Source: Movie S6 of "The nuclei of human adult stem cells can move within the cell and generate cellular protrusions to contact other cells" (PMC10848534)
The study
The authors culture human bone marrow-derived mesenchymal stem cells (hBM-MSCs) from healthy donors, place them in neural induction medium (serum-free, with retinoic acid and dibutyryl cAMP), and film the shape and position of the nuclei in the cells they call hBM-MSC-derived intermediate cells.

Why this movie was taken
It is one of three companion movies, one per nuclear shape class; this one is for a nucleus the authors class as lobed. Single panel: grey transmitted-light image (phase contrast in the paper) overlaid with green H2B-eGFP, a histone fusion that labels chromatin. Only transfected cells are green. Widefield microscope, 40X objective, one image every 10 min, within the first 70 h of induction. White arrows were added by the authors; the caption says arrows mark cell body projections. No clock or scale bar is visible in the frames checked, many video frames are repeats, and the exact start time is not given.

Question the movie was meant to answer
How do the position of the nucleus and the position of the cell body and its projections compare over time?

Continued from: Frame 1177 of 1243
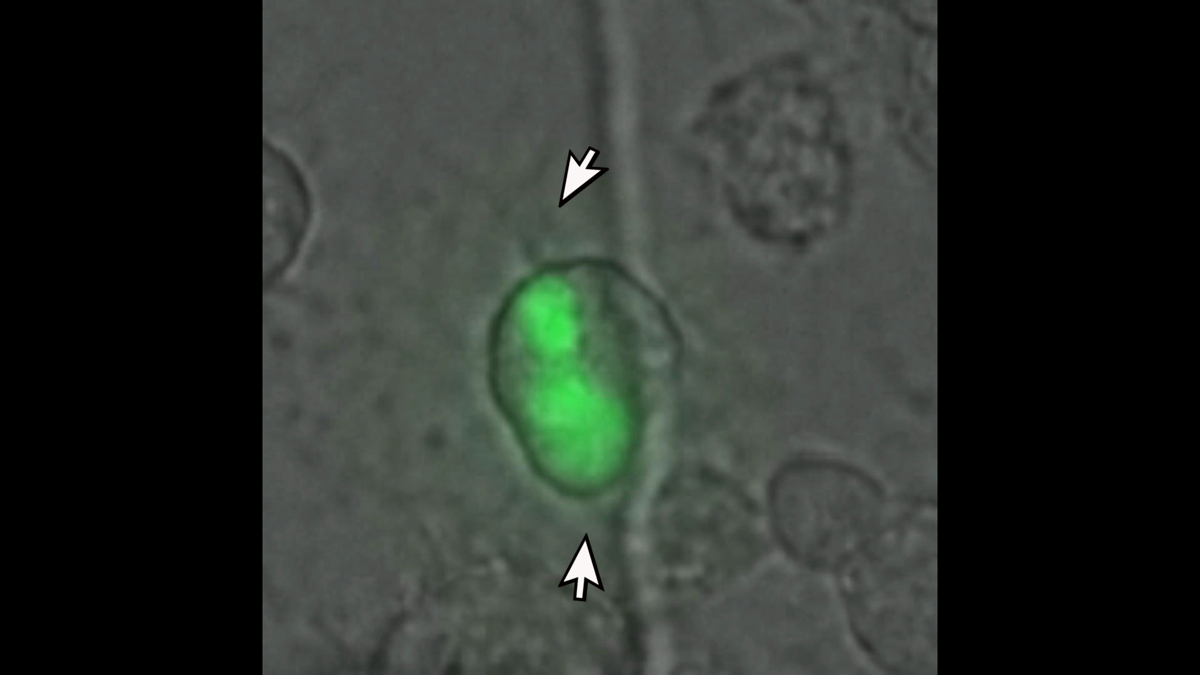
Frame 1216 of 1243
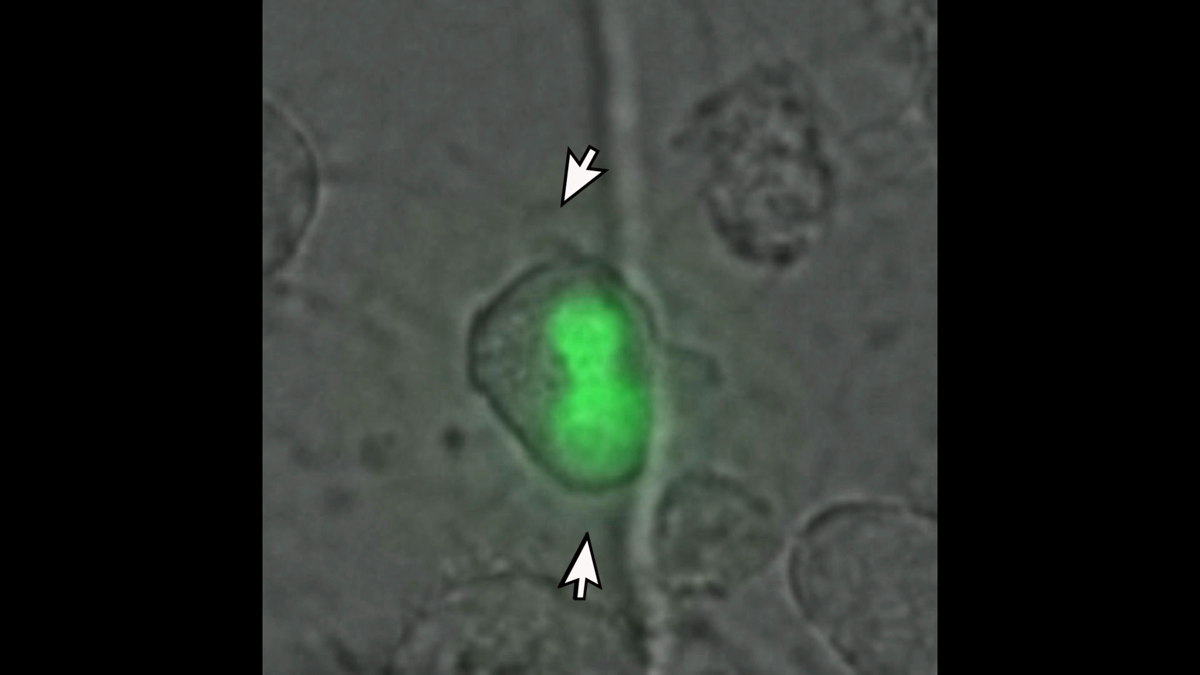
The cell moves its nucleus across to the opposite flank while cytoplasm fills the side it left. The large lobe shifts first: the narrow end near the second projection moves sideways with it, tilting the nucleus while the smaller lobe stays near its original flank. Late on, the smaller lobe swings across too and the large one drifts slightly back, leaving the nucleus roughly upright between the two projections.

The early joint movement again fits a lobe wedged in that end. Overall, though, the body's outline bulges toward the flank the nucleus leaves, so the body is not simply carrying it. Cytoplasmic flow, motors or contraction of that flank could drive the exchange.

Granular cytoplasm now sits on the other side of the waist, so a structure fixed in one notch looks unlikely again. A faint new process appears beside the flank the nucleus now occupies, but only after most of the shift, so it probably did not lead it. The H2B-eGFP bridge persists, looking shorter, probably through tilt.

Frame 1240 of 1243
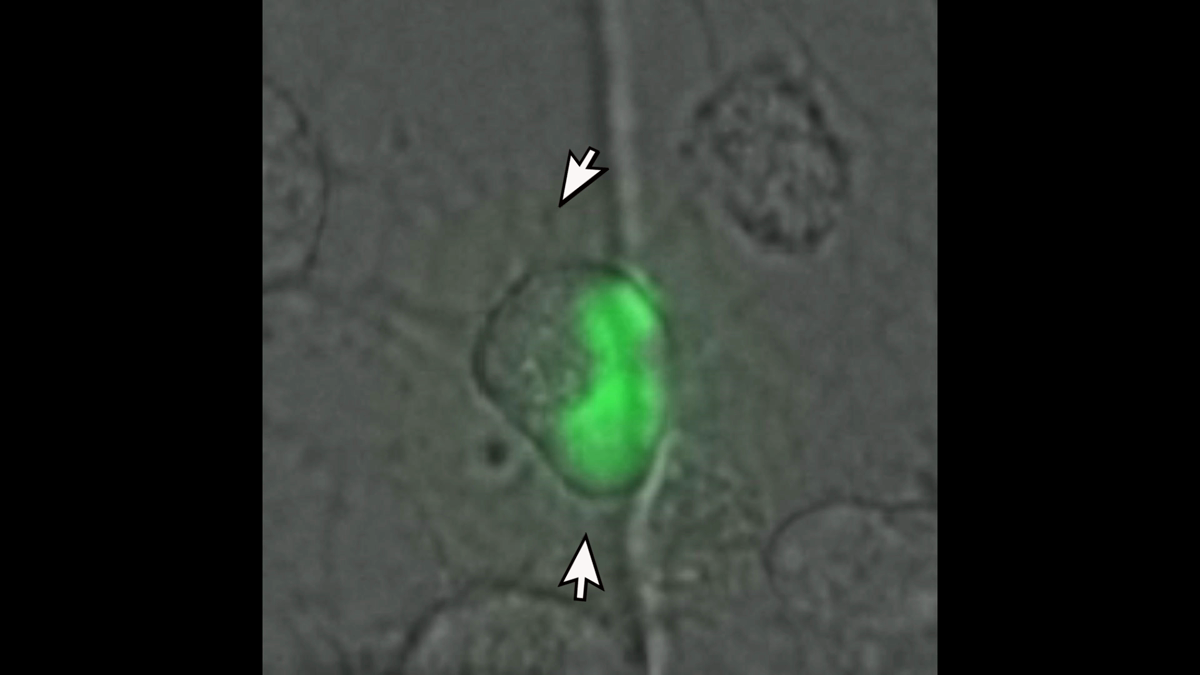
The cell completes the nucleus's move to one flank, pressing it against the margin while granular cytoplasm fills a broad pocket opposite. Most of this happens late, after the nucleus has held nearly still. The smaller lobe swings outward, while the large lobe stays in the narrow end near the second projection, again compatible with wedging there. The body shifts slightly the same way, but less than the nucleus.

H2B-eGFP now outlines a bean shape, with a deep notch facing the granular pocket and a shallower one at the margin. Cytoplasm, perhaps with a centrosome-Golgi cluster, may be bending a soft nucleus against the cortex, though tilt could also hide one notch. The bright strip in the smaller lobe overlaps the body's bright edge, so it need not be denser chromatin.

The faint process beside this flank rounds up, fades, returns and is lost, so it was probably a transient bleb or ruffle. The nucleus ends with one lobe still facing the second projection and the other away from the first, having slid sideways with no visible change in either, which supports the movie's overall pattern: its position is only loosely coupled to projections.

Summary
Chromatin labelled by H2B-eGFP shows a two-lobed nucleus moving inside a compact, weakly travelling stromal cell. No clock is visible, but the file holds 199 different images, each shown for about six video frames; at 10 min per image it spans about 33 h, and an hour is roughly 37 frames. By frame 16 the large lobe was swinging across the body, and by 133 (3.5 h) it faced the first projection as the cell rounded up. It passed that projection by 172 and continued toward the second's side by 208 (5.5 h), a turn of about 270°. From 277 to 910 (about 17 h) the nucleus only rocked, within a range of about 60°, with reversals, pauses and bulges that formed and were taken back. From 1009 to 1078 the large lobe worked its way into the end near the second projection, and it stayed there. By 1240 the nucleus lay against one flank, opposite granular cytoplasm. The lobes stayed connected throughout, and no division was seen. Fluctuating torque from microtubule motors, cortical contraction and cytoplasmic flow could all contribute; none is labelled.

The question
The nucleus moves within the cell rather than with it. While it turned about 270° in the first 5.5 h, the marked sites and the body's outline did not turn with it, so whole-cell rotation cannot explain the movement. The centre of the nucleus wandered by up to about half a nuclear length, whereas the flank of the body opposite the later bulges stayed within about a tenth in most images, so migration does not explain it either. Coupling to projections is loose. At 583 the nucleus lies across the line joining the two marked sites. Before 1009 a taper extends toward the second projection as the lobe swings away, and the lobe approaches only as the taper retracts. Coupling does appear at times: the body bulges around the lobe, and from 1078 onward the lobe occupies the narrowed second end. The projections are faint and the second arrow moves after 1009, so projection length and timing cannot be measured. One cell cannot establish a rule.

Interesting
First, the nucleus completes about one net turn (roughly 380°), ending at 1240 oriented much as at frame 1, and most of that turn comes in the first sixth of the movie. This could mean sustained torque early, then balanced forces. I am fairly sure of the turn: the lobes overlapped only briefly and kept their size difference afterwards, though their identities are still inferred. In cerebellar granule neurons, losing Nesprin-2, which links the nucleus to dynein and kinesin-1, reduces nuclear rotation (PMC11310688). Three-dimensional lobe tracking, with dynein or LINC disruption compared with myosin inhibition, would test it.

Second, the waist outlasts rotation, bulging and rounding, often with granular cytoplasm beside it. An intrinsic lamina fold or a perinuclear structure could maintain it. In HL-60 cells retinoic acid, also present here, induces lobed nuclei, nocodazole prevents this, and the centrosome often lies among the lobes (PMC516025). The waist's persistence is fairly certain, its cause is not, and the granules change sides. Lamin, centrosome and Golgi labels, with microtubule or lamin perturbation, would help.

Third, the large lobe repeatedly fills bulges with little visible cytoplasm beyond it, and a neighbour forms bleb-like caps. Either weak cortex lets pressure move the nucleus, or the moving nucleus pushes the cortex out. My confidence is low, because depth overlap could mimic bulges. Confocal imaging of membrane, actin and myosin, with local cortical ablation, would test this.

